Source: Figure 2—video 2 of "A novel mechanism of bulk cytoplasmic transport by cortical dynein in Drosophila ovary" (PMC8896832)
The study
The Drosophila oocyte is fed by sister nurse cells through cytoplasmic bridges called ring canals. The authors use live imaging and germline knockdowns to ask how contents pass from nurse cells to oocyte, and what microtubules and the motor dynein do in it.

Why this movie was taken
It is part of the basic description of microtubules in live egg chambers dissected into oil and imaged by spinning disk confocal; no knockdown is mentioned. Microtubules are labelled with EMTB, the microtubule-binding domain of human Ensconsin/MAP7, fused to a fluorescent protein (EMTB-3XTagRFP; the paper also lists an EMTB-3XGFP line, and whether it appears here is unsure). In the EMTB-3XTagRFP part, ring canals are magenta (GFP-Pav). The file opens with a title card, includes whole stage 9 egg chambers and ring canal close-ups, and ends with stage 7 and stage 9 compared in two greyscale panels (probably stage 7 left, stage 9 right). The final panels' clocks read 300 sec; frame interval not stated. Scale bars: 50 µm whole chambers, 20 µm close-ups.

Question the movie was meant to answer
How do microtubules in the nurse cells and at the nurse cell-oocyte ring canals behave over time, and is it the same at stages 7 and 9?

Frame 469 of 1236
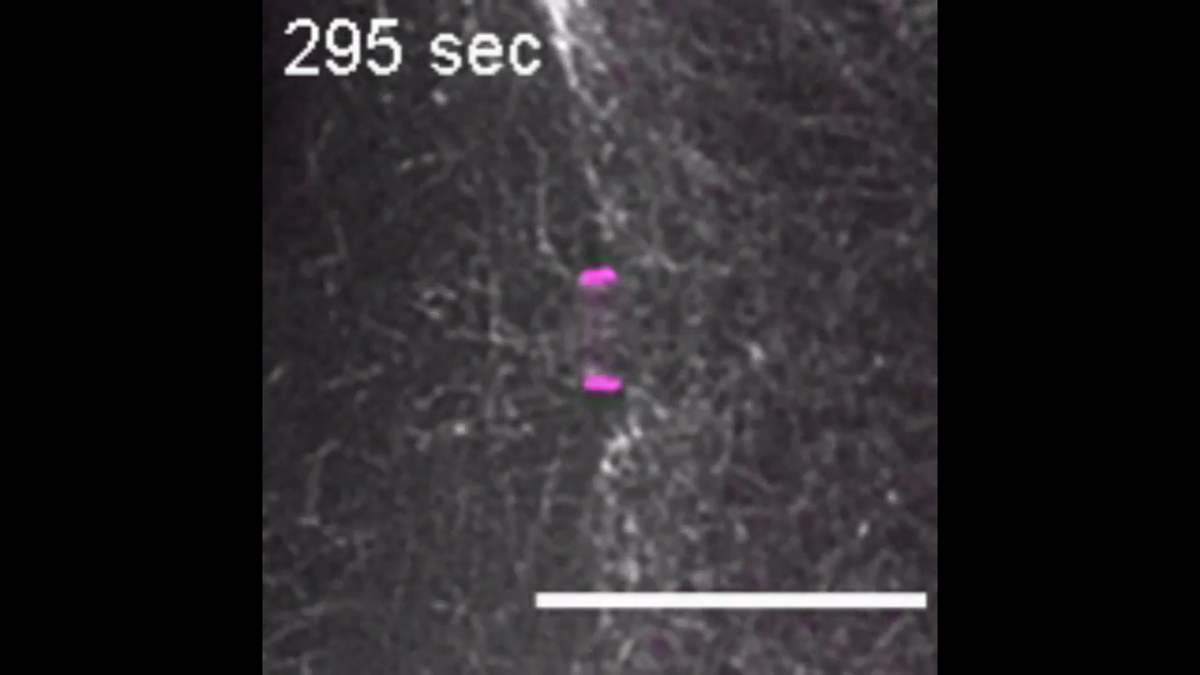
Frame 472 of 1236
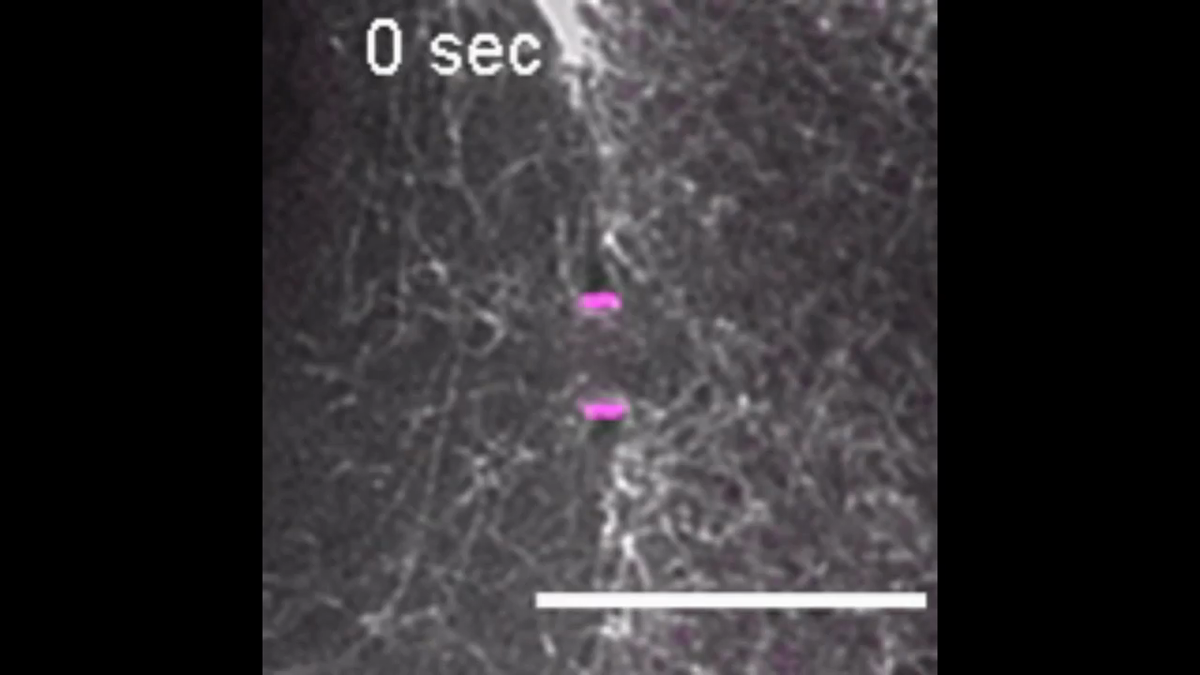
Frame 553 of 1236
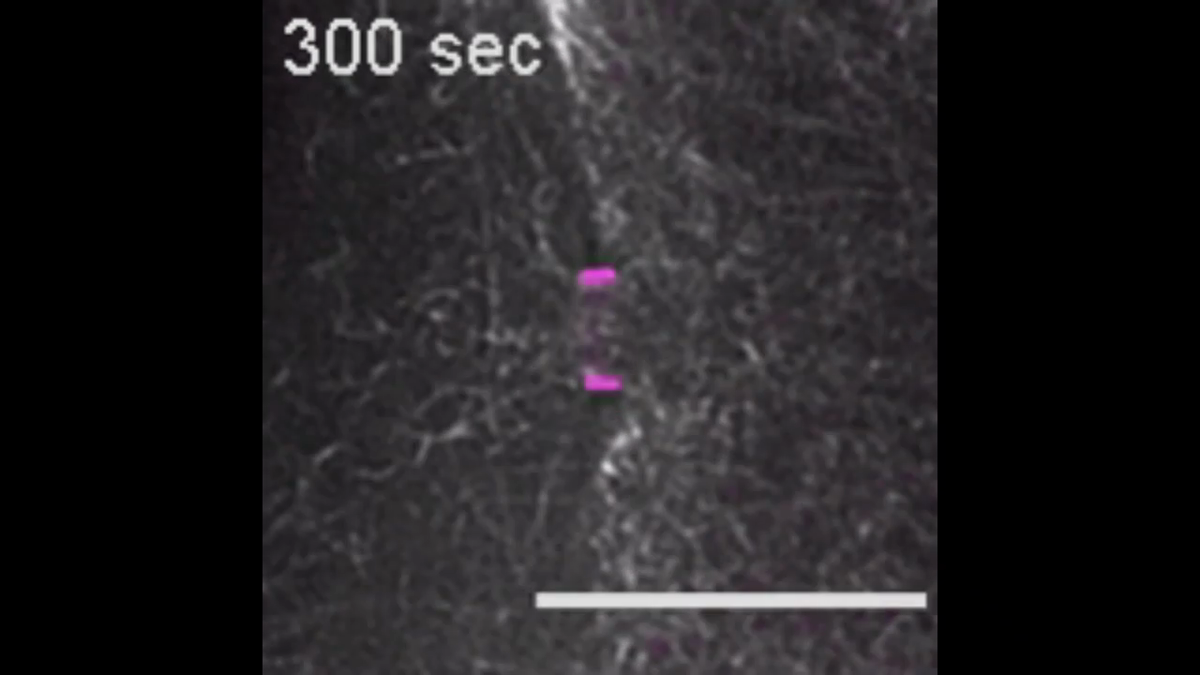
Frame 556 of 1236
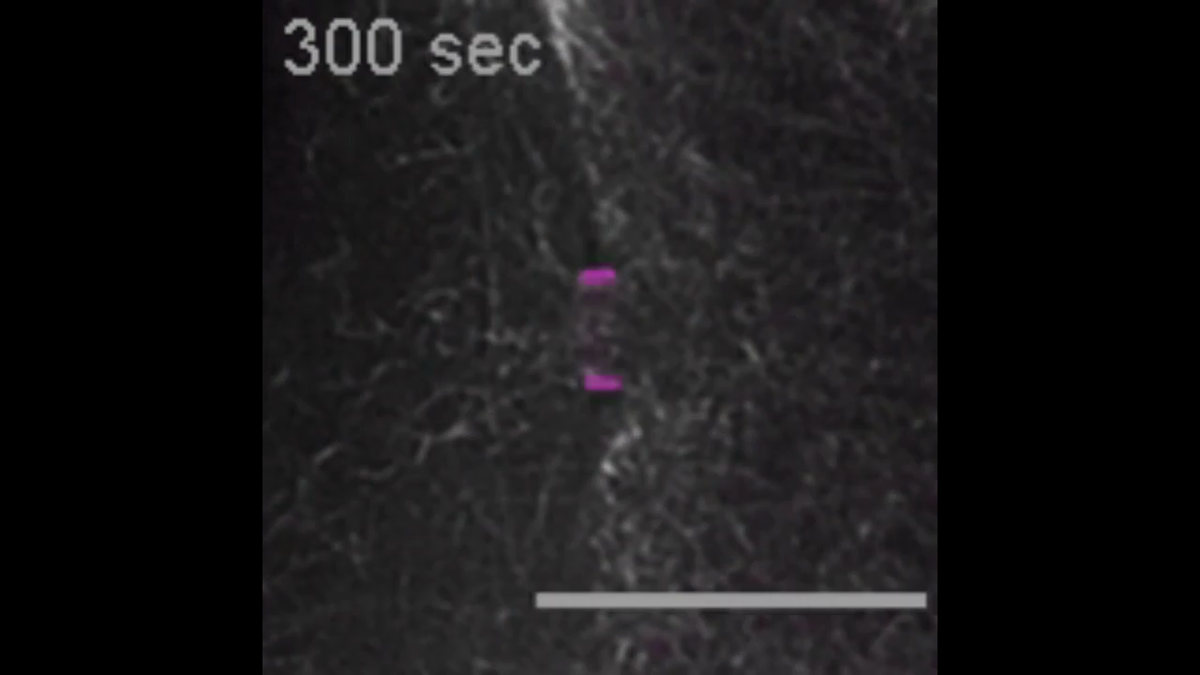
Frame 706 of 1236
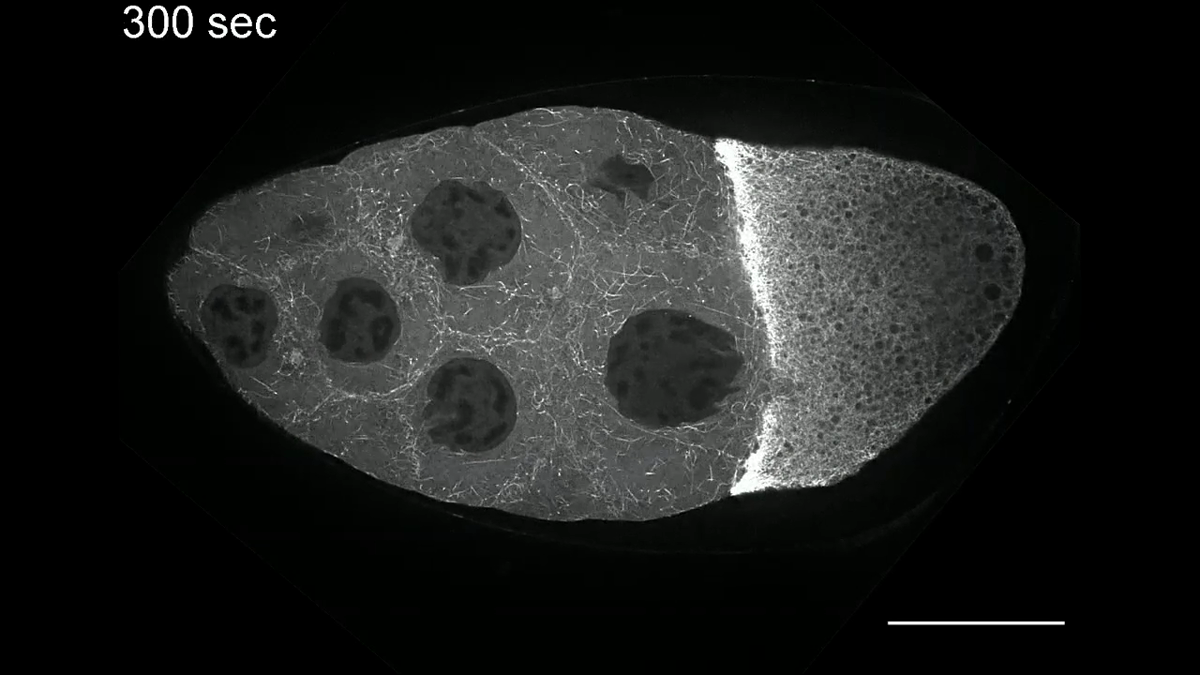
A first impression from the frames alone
Entry may come in pulses: a filament-poor pocket opens behind a curved filament front in both stage 9 chambers. In the TagRFP chamber a curved front of filaments stands a few micrometres inside the oocyte at about 110 s, with a dimmer zone between it and the canal, and later loosens into the mesh. In the GFP chamber a darker pocket opens in the gap from about 125 s, curved filaments line its oocyte side, and filaments have refilled the entrance by 285-300 s. A steady stream of uniform cytoplasm would not predict such a cycle. Possible causes are alternating filament-rich and filament-poor cytoplasm, intermittent motor activity, or a large EMTB-excluding organelle or vesicle cluster passing through. Only one cycle is seen per chamber, in one plane.

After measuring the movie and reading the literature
Nurse-cell cytoplasm stands as a plume in the oocyte
The dark pocket just inside the egg cell is a standing gap in the egg's microtubule mesh at the mouth of the feeding canal, most likely filled by newly arrived nurse-cell cytoplasm, and nothing here shows that the cytoplasm comes in pulses.

Pulsed entry, the claim under test, is not supported, and the decisive test (20-30 min volumes with a volume marker) cannot be run on these clips.

At stage 9 nurse-cell cytoplasm creeps into the oocyte through ring canals. The first reader saw a dark pocket behind a curved filament front just inside the canal in two chambers and suggested pulses.

The pocket is real but it is not an episode. The zone facing the canal is darker than the mesh 6 µm to either side in every frame measured, in both chambers of this movie and in 6 of 6 microtubule recordings overall, with two label types. One is a myosin-II knockdown. Mitochondria show the reverse, richer at the mouth than beside it, in 4 of 4 recordings, though only in 78% of frames in the myosin-II knockdown. Both labels were imaged together in one chamber, where the microtubule-poor mouth is filled with mitochondria continuous with the canal.

I therefore read the pocket, at about 80%, as a standing plume of newly delivered cytoplasm in a gap of the oocyte's anterior mesh. Three results limit this. The flanks include the bright cortical band, so part of the contrast is simply the opening. The pocket is darker than the deeper oocyte in only 3 of 6 recordings. And in two of them it is well above nurse-cell level. That flow pushes the mesh aside is inferred. No plume was seen by eye in two dynein-knockdown recordings, but their oocytes are tiny and unmatched.

The reported cycle is weak. The GFP pocket varies by 15%, as do 9% of control boxes; for TagRFP 36% vary as much. The second pass is a loop of the first. Oocyte-side motion in the GFP chamber stays forward or zero, though two gap readings are negative. Mitochondrial speed in one chamber falls once, from 61 to 11 nm/s, shows no significant period, and does not track filament content after detrending, which removes a lead I had first kept. My speeds are coarse and below the paper's, so weak or slow pulsing remains possible. In Jupiter-GFP the plume also changes size and its front jumps inward near the end.

The source paper reports the bulk flow at 118-141 nm/s with kymographs. The passages and figures I looked at do not describe the pocket, and seven searches found no report of pulses. What remains new is a small description: a standing microtubule-poor, mitochondria-rich zone at the canal mouth, which bulk flow into a denser mesh would lead one to expect.

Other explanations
1. Pulsed entry from intermittent motor activity (about 7%). Tests needed: recurring pockets and speed changes that go with them. Run: fig3-video1 mitochondrial speed has no significant periodicity after detrending (autocorrelation at most 0.27 in size over lags of about 7-105 s; null limit 0.30; n=43 steps, 1 chamber), and EMTB at the mouth does not follow speed (detrended rho 0.02, p=0.89). In EMTB-GFP the oocyte-side shifts stay forward or zero (0-44 nm/s). In its favour: speed is not constant, 61±16 nm/s at 0-50 s to 11±4 at 250-300 s, one run-down, possibly photodamage; and gap speed in EMTB-GFP reads -35 and -18 nm/s at 210-225 s. Speeds read below the paper's 118-141 nm/s in coarse 9-18 nm/s steps, so slow or weak pulsing is not excluded. Not possible here: 20-30 min z-stacks.
2. A passive hole in the cortical mesh at the canal, with no displacement by flow (about 15%, overlaps the best explanation). Fits the dark mouth; does not by itself explain the mitochondria inside it.
3. Large EMTB-excluding organelle or vesicle cluster (about 4%). GFP pocket grey level (91-94) is near nurse-cell cytoplasm (94-99), not black like vesicles. A round outline in TagRFP at 135-150 s is unexplained.
4. Focus shift making the cycle (about 7% for the cycle). The nurse nucleus changes outline in the GFP clip.
5. Ordinary mesh variation making the cycle: likely, see 9% and 36% of boxes.

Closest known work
Nearest, opened: PMC8896832 (source). Same: dynein-driven, myosin-independent bulk entry of cytoplasm and cargo at stage 9. Left as new: only that the canal mouth holds a standing microtubule-poor, mitochondria-rich zone, visible in its videos but not described in the passages read.
Opened (ring-canal passages): PMC6403103. Same: nurse-cell structures (cytoophidia) funnel through the canals into the oocyte. Differs: another cargo, no microtubules or flow record.
Not opened, abstracts only: PMC6338466 (simulated microtubule streaming), PMC7612008 (early cyst).
Seven searches found no report of pulsed entry at mid-oogenesis; they cover openly licensed titles and abstracts only.

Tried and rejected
Faster flow goes with a filament-poor plume (a lead in my first draft): rejected. Raw rho -0.40 (p=0.007) is a shared trend; it is -0.01 at 50-250 s and 0.02 after detrending.
'Mitochondrial plume not assessable in fig2-video9': replaced by measurement, present in control, weaker in zip-RNAi with a double peak.
Kymographs at the canal in both EMTB chambers: no repeated diagonal bands (the GFP panel of a check was display-saturated and redone).
Whole-frame drift of exactly zero: not trusted, replaced by local matching.
Jupiter nurse-cell and plume speeds: many search-limit values at low correlation, discarded.
Jupiter plume area 20,564-42,310 px² and front position: the area falls at the end and the front jumps from about 534-552 to 446-458 px from about 270 s. This is either a filament crossing the threshold or real partial filling, so I do not claim constant size.
Canal-mouth level in fig2-video6 wanders (control 63-79, zip-RNAi 46-76) with no clean period.

